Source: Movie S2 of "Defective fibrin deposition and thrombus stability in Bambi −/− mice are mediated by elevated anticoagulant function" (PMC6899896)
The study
The authors injure the wall of cremaster muscle arterioles with a pulsed laser in living, anaesthetised mice and film thrombus formation. They test what BAMBI, a transmembrane protein related to TGF-β type I receptors and present on platelets and endothelial cells, does in it.

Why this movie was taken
It compares one wild-type mouse (Bambi+/+, left, blue border) with one mouse lacking Bambi (Bambi-/-, right, red border). Green is platelets (DyLight 488 antibody against platelet GPIbβ); red is fibrin(ogen) (injected Alexa 647-labelled fibrinogen); yellow is both in the same region. Fluorescence is combined with grey brightfield, which may be missing from a panel in some frames. Intravital microscopy, 63x water-immersion objective. Each panel has its own timer at top left (hours:minutes:seconds.milliseconds), running from 0 to about 4 min. The moment of the laser pulse on this clock is not stated. Scale bar 10 µm.

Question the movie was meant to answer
How do platelet and fibrin(ogen) signals at the injury site change over time, and do they differ between the two genotypes?

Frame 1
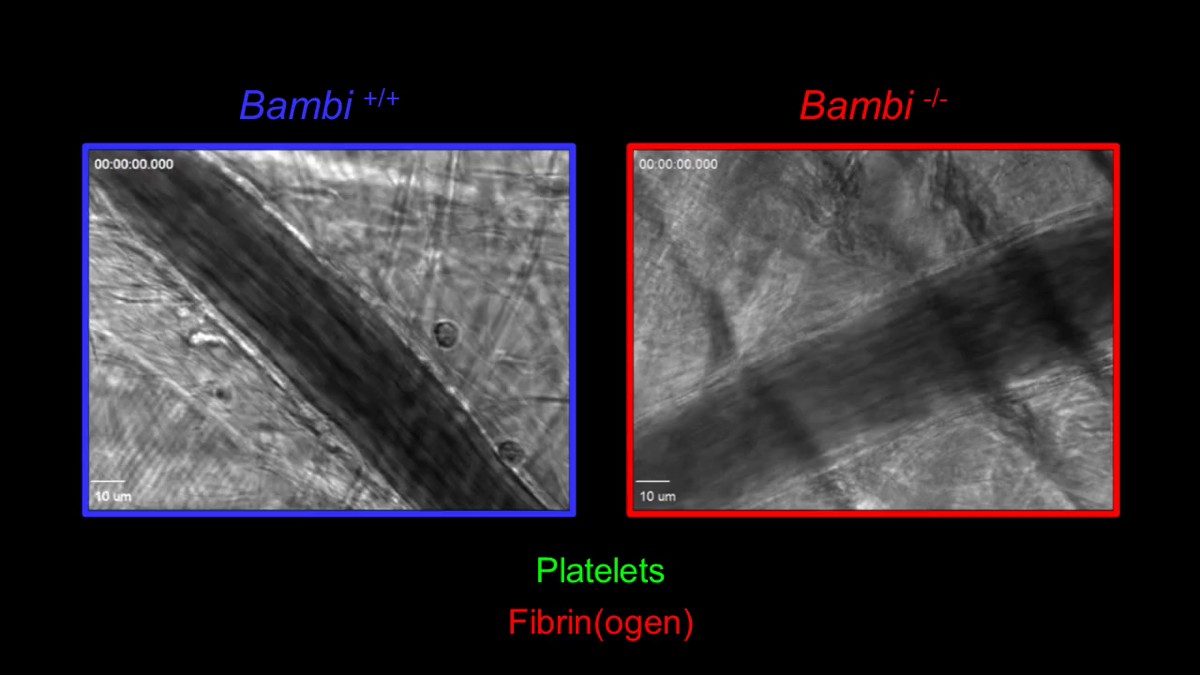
Both arterioles are carrying blood, with no thrombus visible in either. Each lumen, roughly 30 µm wide, is dark because packed red cells absorb the light, and the fine streaks along its axis are what red cells moving fast during the exposure would leave. Thin, continuous lines mark the walls, where endothelium lies inside a thin layer of smooth muscle. The rounded cells beside the wild-type vessel are probably tissue cells such as mast cells, and the dark bands crossing the knockout vessel are probably capillaries at another depth.

Healthy endothelium keeps this blood fluid by releasing nitric oxide and prostacyclin, which restrain platelets, and by displaying thrombomodulin and heparan sulfates, which restrain thrombin. From other work, laser injury activates the endothelium and exposes tissue factor; the resulting thrombin activates platelets and converts fibrinogen to fibrin. The experiment asks whether losing BAMBI, from platelets and endothelium alike, alters that balance.

Neither GPIbβ-labelled platelets nor labelled fibrinogen stands out at either wall. Both circulate, but dispersed and moving, so only local accumulation should show clearly. This looks like a pre-thrombotic baseline, although the frame cannot show whether the laser has just fired.

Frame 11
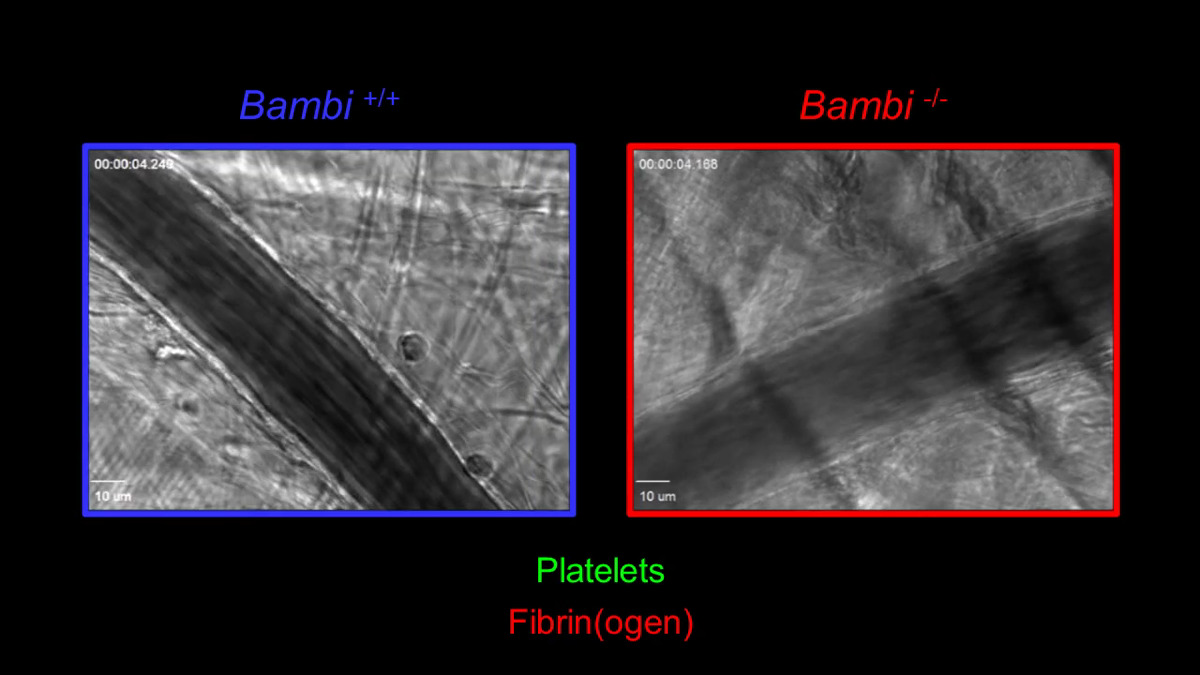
Both arterioles are still carrying blood without starting a thrombus. The streak pattern in each lumen keeps changing along the vessel axis, so red cells are still moving, and neither GPIbβ-labelled platelets nor labelled fibrinogen has built up at either wall. The wild-type arteriole has not constricted or dilated noticeably: its two walls moved together with the neighbouring rounded cells, so the whole tissue shifted under the objective (or was repositioned), with no sign of a smooth-muscle response.

In other laser-injury studies, platelets usually start collecting within seconds of the pulse. Four seconds without capture therefore fits an intact endothelium that has not yet been hit, or one hit so recently that thrombin and adhesive surfaces have not built up. I favour the first, because no wall shows a local defect or bulge, though brightfield could miss a small injury. At this stage the genotypes do not differ visibly: losing BAMBI has not produced visible spontaneous platelet or fibrin deposition here.

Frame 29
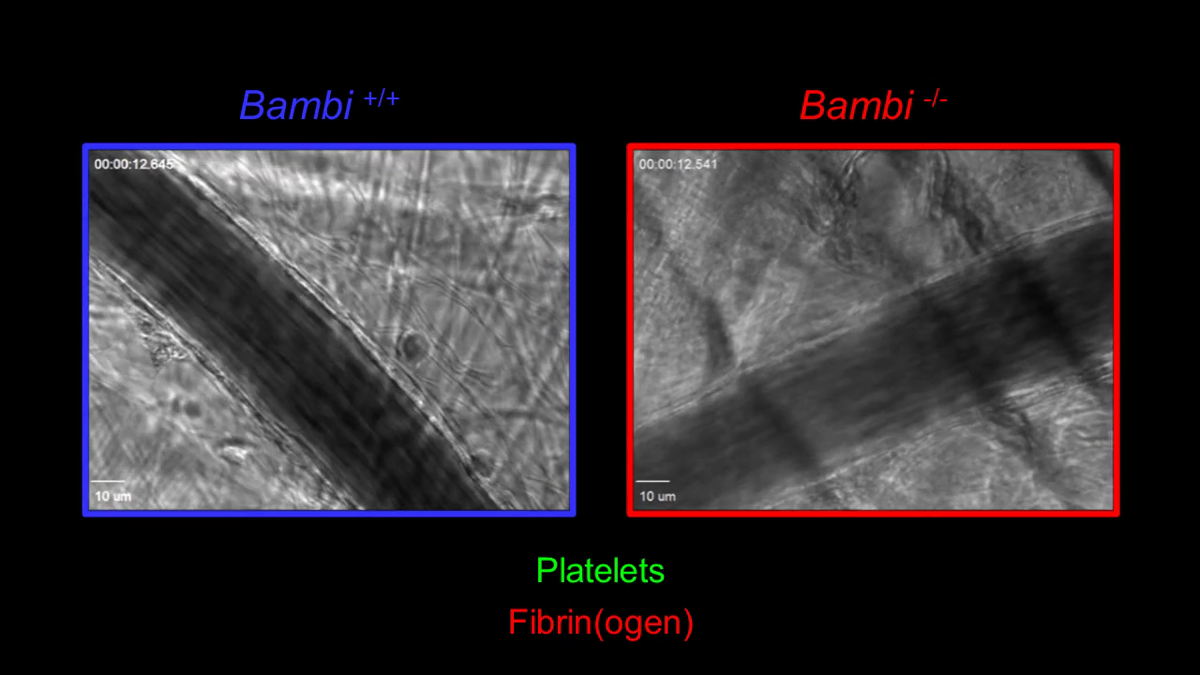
Neither arteriole has begun to form a thrombus. Red cells still stream along both lumens, and neither GPIbβ-labelled platelets nor labelled fibrinogen has collected at either wall. The wild-type walls now look sharper and double-edged, and a refractile body beside the vessel looks granular, but these changed together with the blurring of the neighbouring rounded cell. That points to a new focal plane, so I would not read it as endothelial damage or mast cell degranulation. Both lumens keep about the same width, giving no sign of arteriolar spasm.

Eight more seconds without capture strengthen the view that the laser has not yet fired: in other laser-injury studies, activated endothelium and local thrombin would probably have begun recruiting platelets by now. The endothelium's anticoagulant surface therefore seems intact in both mice. Without a visible injury, the matching absence of signal says nothing yet about how BAMBI shapes the response.

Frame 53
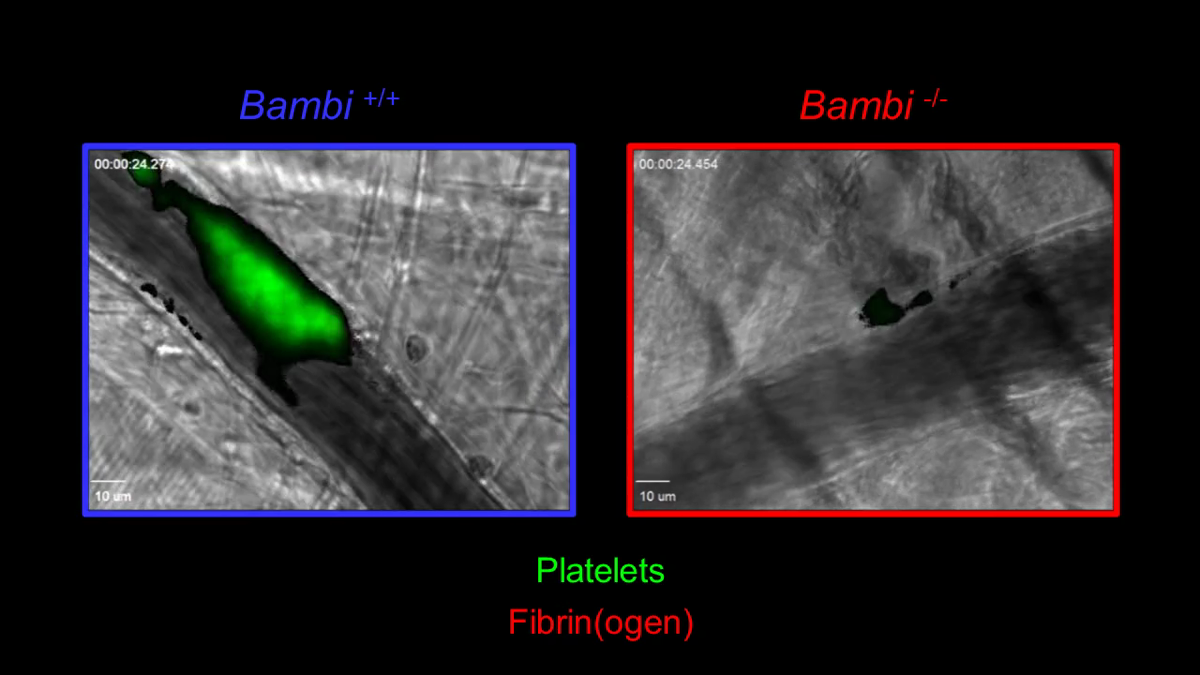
Both arterioles have now been injured, and platelets answer within about three seconds in each. In the wild type, a cluster of small rounded bodies appears along one wall between 14.0 and 15.8 s, probably endothelium disrupted by the pulse, and a thin GPIbβ layer covers that wall by 17.3 s. In seven more seconds it becomes a bright mass filling roughly half the lumen or more. Such growth fits platelets recruiting one another: in other laser-injury work, thrombin, released ADP and thromboxane activate arriving platelets, and αIIbβ3 links them through fibrinogen. A patch on the opposite wall shrinks after 20 s, suggesting weakly held platelets. Streaks still pass the mass, so flow continues.

In the knockout, dark, rounded material appears just outside the wall between 19.9 and 21.7 s and stays there, probably red cells that escaped through a breach. Platelets gather beside it by 23.1 s, in small, dim clumps. First capture is thus not obviously delayed without BAMBI, but about 1.5 s after first signal the wild-type deposit was already larger. One vessel each cannot establish a BAMBI effect.

Neither vessel shows distinct fibrin(ogen) yet; platelets lead, and any early fibrin is below the displayed signal.

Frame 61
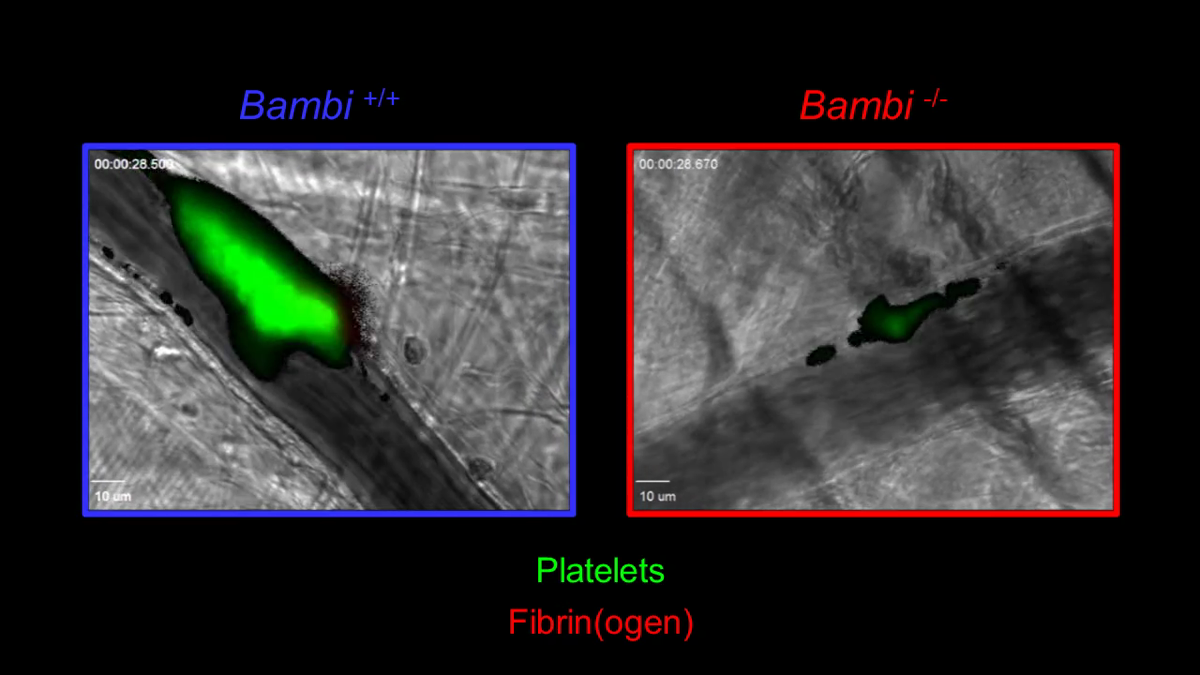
Fibrin(ogen) has begun to collect at the wild-type injury, about 11 s after the first platelets. Only faint flecks edge the granular wall until about 27 s; by 28.5 s the signal spans the wall-side end of the thrombus and reaches into adjacent tissue, with little across the rest of the platelet mass. That location suggests thrombin made by tissue factor in the injured wall, although fibrinogen leaking through the wall or bound by platelet αIIbβ3 would look similar.

The wild-type platelet core brightens, probably through denser packing and recruitment. Its luminal lobe extends, retracts and then regrows broader, while a clump beyond the far tip moves away from the injury. The periphery therefore seems looser than the core, as in other laser-injury work.

Knockout platelets keep accumulating, but as a small, brightening clump spreading along the wall, without visible fibrin(ogen). About six seconds after their first signal, they lag behind wild-type growth at a similar stage; unequal injury remains possible.

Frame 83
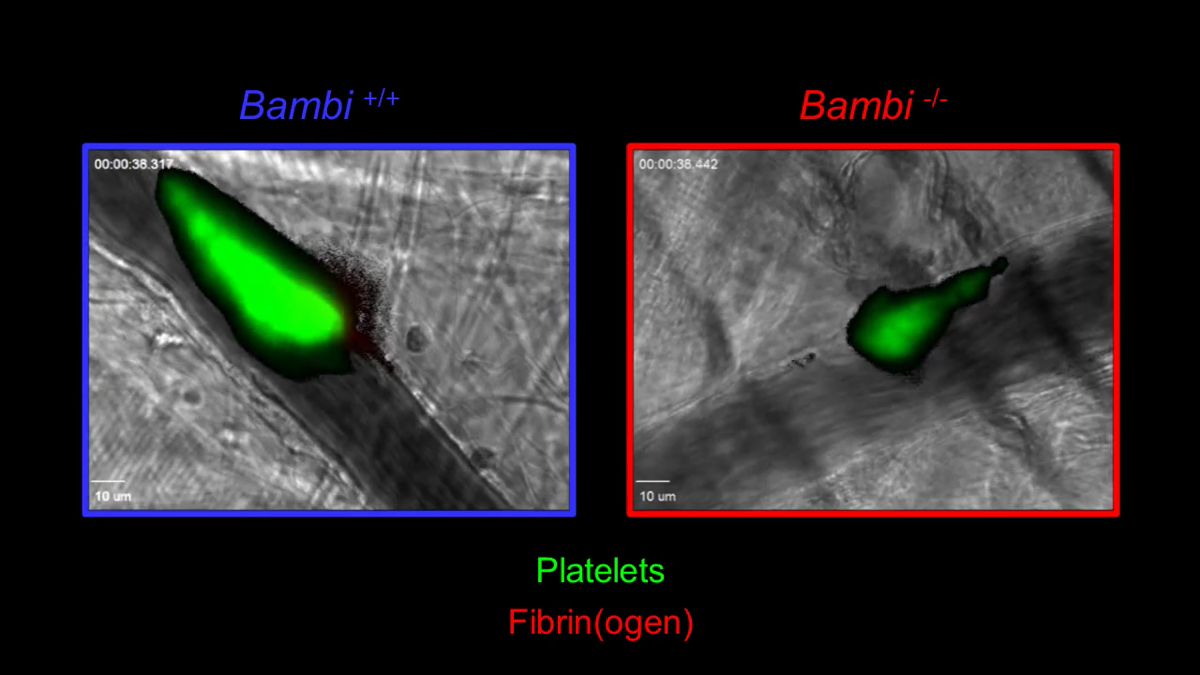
Wild-type platelets bring their thrombus to its largest size so far, then stop gaining. Its displayed area grows by about a fifth between 28.5 and 34 s, to roughly 1,700 µm², and the bright GPIbβ core widens with it, mostly by 31 s. Both then level off, so loss at the surface probably balances recruitment, though saturated display hides changes inside the core. The edge remains labile. Luminal lobes re-form and retract, and a small clump on the wall beside the injury brightens around 31–33 s, becomes joined to the mass by 35.5 s, then loses its signal. Opposite-wall clumps also enlarge briefly before disappearing, as expected of weakly activated platelets under shear.

Fibrin(ogen) spreads farther around the injured wall and into adjacent tissue, ending as a short extension along the wall, still with little across most of the platelet mass. This supports a wall-centred thrombin source, with leakage still possible.

Knockout platelets have switched to clear growth: their clump thickens, brightens and bulges into the lumen, keeping a tail along the wall. Yet about 15 s after first platelet signal, fibrin(ogen) remains undetected, even beside the material that escaped through the wall, whereas wild-type showed it by about 11 s. Both responses lag here, with unequal injury unresolved.

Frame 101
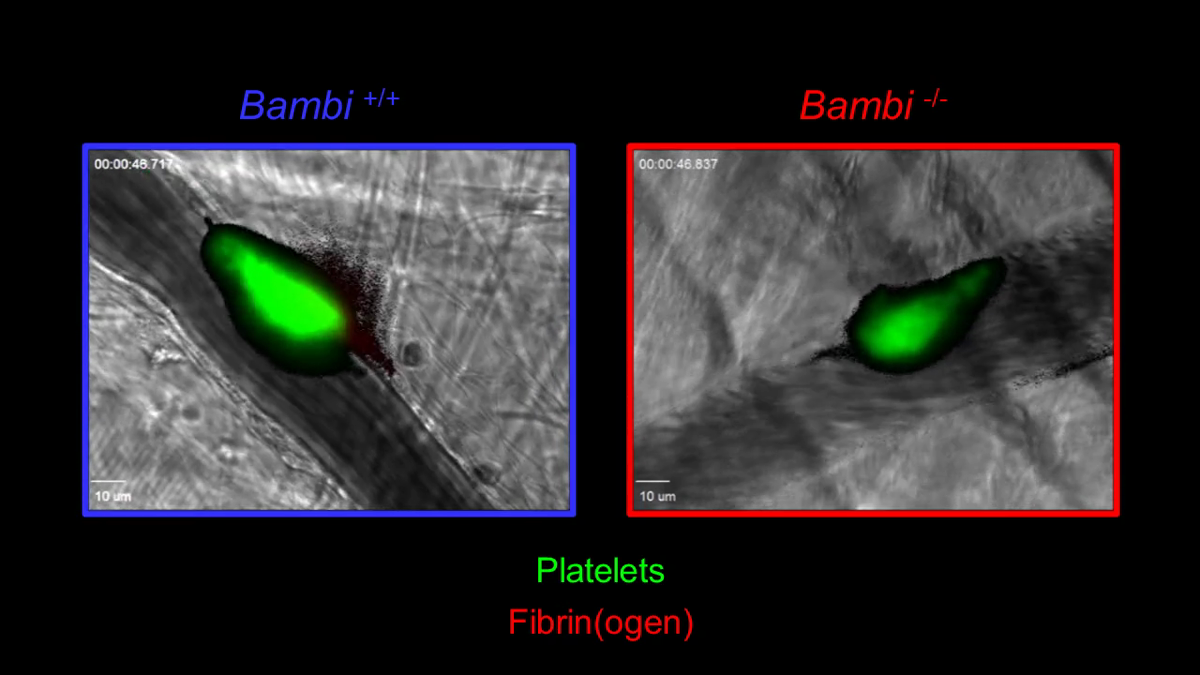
The wild-type thrombus has shed its far end, almost certainly as an embolus. From 38 s platelets extended away from the injury along the vessel; a neck formed by 44 s, thinned by 45.3 s, and by 46.7 s everything beyond it was gone, taking about a third of the displayed platelet area and reopening lumen there. An earlier clump drifted the same way, so this end is probably downstream, where shear pulls on loosely linked platelets. Part of the bright GPIbβ region was lost too, so a dense platelet signal does not guarantee stability. The part that stayed adjoins the injured wall, where fibrin(ogen) strengthens into a wedge and overlaps the platelets' base. Local thrombin and fibrin may anchor it, but this cannot be tested here.

Knockout platelets keep growing modestly, filling out the tail along the wall, though a late focus shift may exaggerate its width. They shed no large piece, and fibrin(ogen) remains undetected about 24 s after first platelets. The size gap has narrowed mainly through wild-type loss.

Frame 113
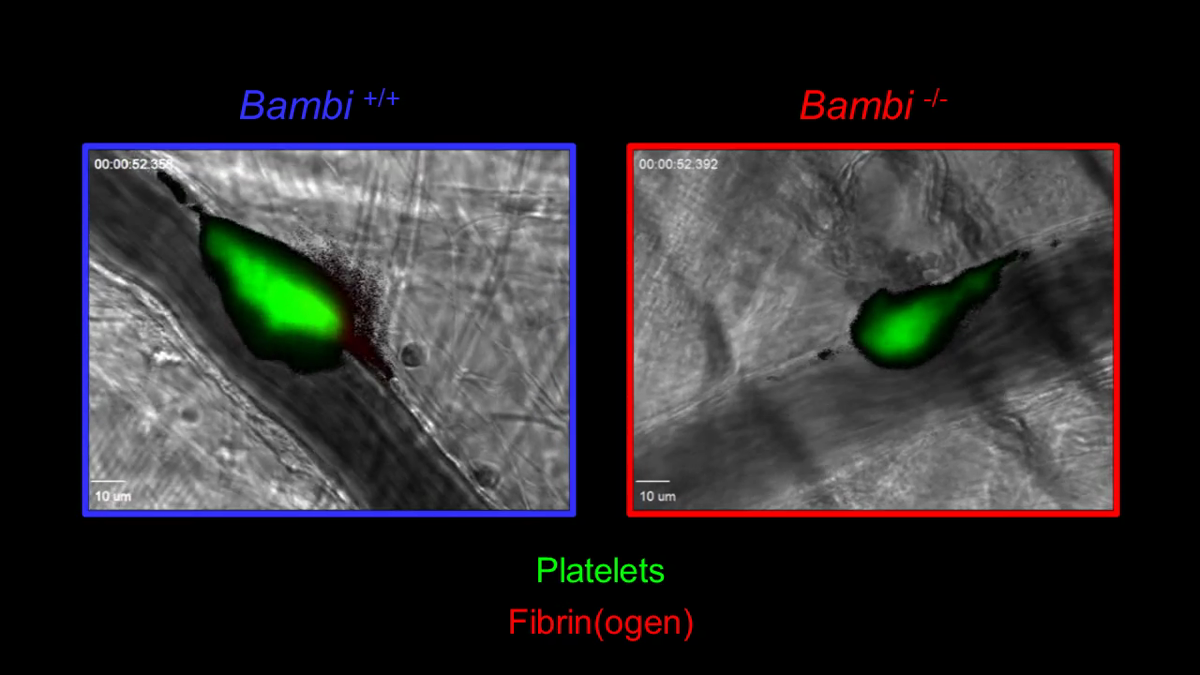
Wild-type platelets repeat the shedding cycle on a smaller scale. After the large loss, they rebuild a tapered tail from the same, probably downstream, end by 49.5 s. The tail narrows and lengthens along the wall by 51 s, then most of it is gone by 52.4 s, leaving a short tip and a faint clump just beyond. A small clump on the wall at the opposite end of the thrombus also grows by 51 s and then vanishes. Recruitment therefore continues, but shear probably removes loosely linked platelets about as fast as they join. The bright core near the injury persists, and the fibrin(ogen) wedge stays at the wall without advancing through the platelets.

Knockout platelets show little net growth. Their mass looked slimmer as soon as focus returned at 48.2 s, so much of the tail filling I described earlier was blur. The tail then extends slightly along the wall, with tiny, faint clumps beyond it by 51 s that may be shed or newly attached platelets. Fibrin(ogen) is still undetected about 29 s after the first platelets.

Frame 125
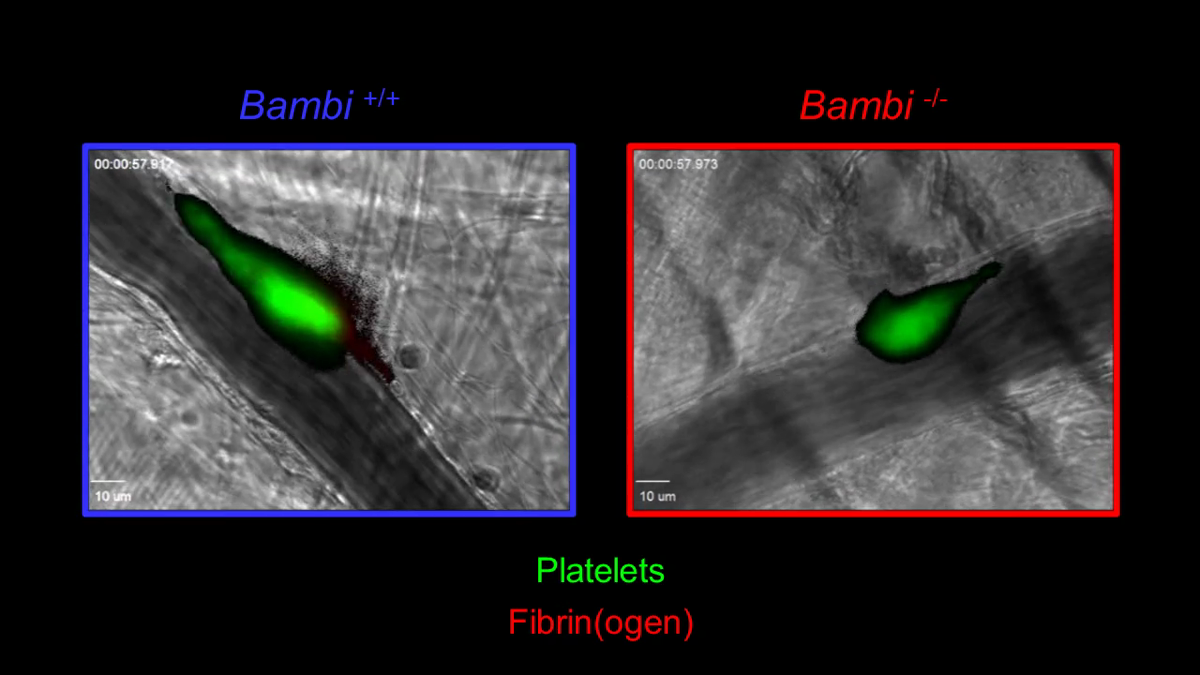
Wild-type platelets are being remodelled by shear into a slimmer, streamlined mass. The luminal bulge is largely lost by 55 s, including a short-lived point beside the injury at 53.8 s. The thrombus then stretches along the wall toward its probable downstream end, and by 57.9 s a waist sets off a dimmer lobe. A similar neck preceded the 46.7 s embolus, but this lobe is still attached. The brightest GPIbβ region shrinks toward the injured wall, consistent with firmer attachment there, although redistribution or platelet loss could both contribute. Fibrin(ogen) stays at that base and does not follow the platelets into the lengthening tail.

Knockout platelets also turn over at the edge: a thread runs far along the wall at 56.6 s, then mostly disappears, leaving a small bead at the tip. Tiny clumps on the wall at the other end come and go. The main mass slims slightly, so recruitment no longer clearly exceeds loss. Fibrin(ogen) remains undetected about 35 s after first platelets.

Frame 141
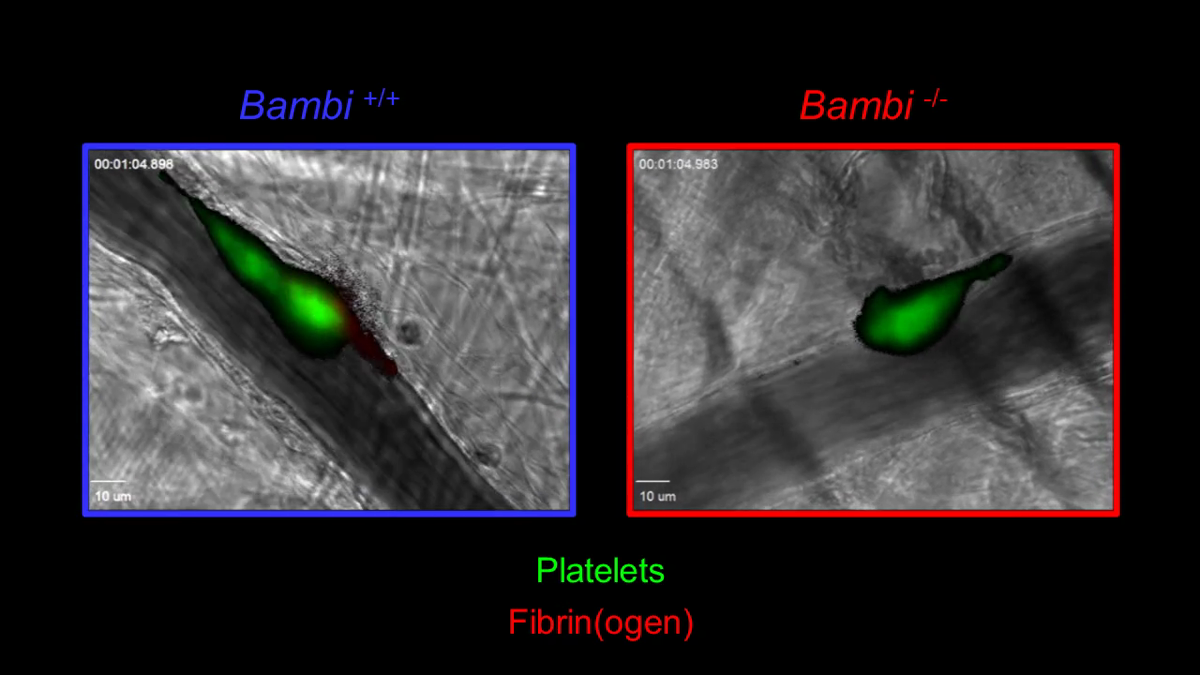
Wild-type platelets complete another shedding cycle and at once begin a new one that reaches deeper into the thrombus. The downstream lobe elongates on a thinning neck at 59.3 s and is gone by 60.7 s, probably as an embolus, leaving faint wall-side clumps. A thin strand lies beyond the blunt remnant at 62.1 s and joins it by 63.5 s as the bright mass stretches downstream. By 64.9 s a waist divides the bright GPIbβ region itself, leaving one compact lobe beside the injury. Such rapid stretching suggests drag is displacing already captured platelets, perhaps with fresh recruitment to the tail. Fibrin(ogen) overlaps only the injury-side lobe, consistent with firmer anchorage there but not proof that fibrin provides it.

Knockout platelets hold a nearly constant main mass; only the tail briefly lengthens at 63.6 s, then shortens. Fibrin(ogen) remains undetected about 42 s after first platelets, so the smaller clump is currently the steadier one, even without visible fibrin(ogen).

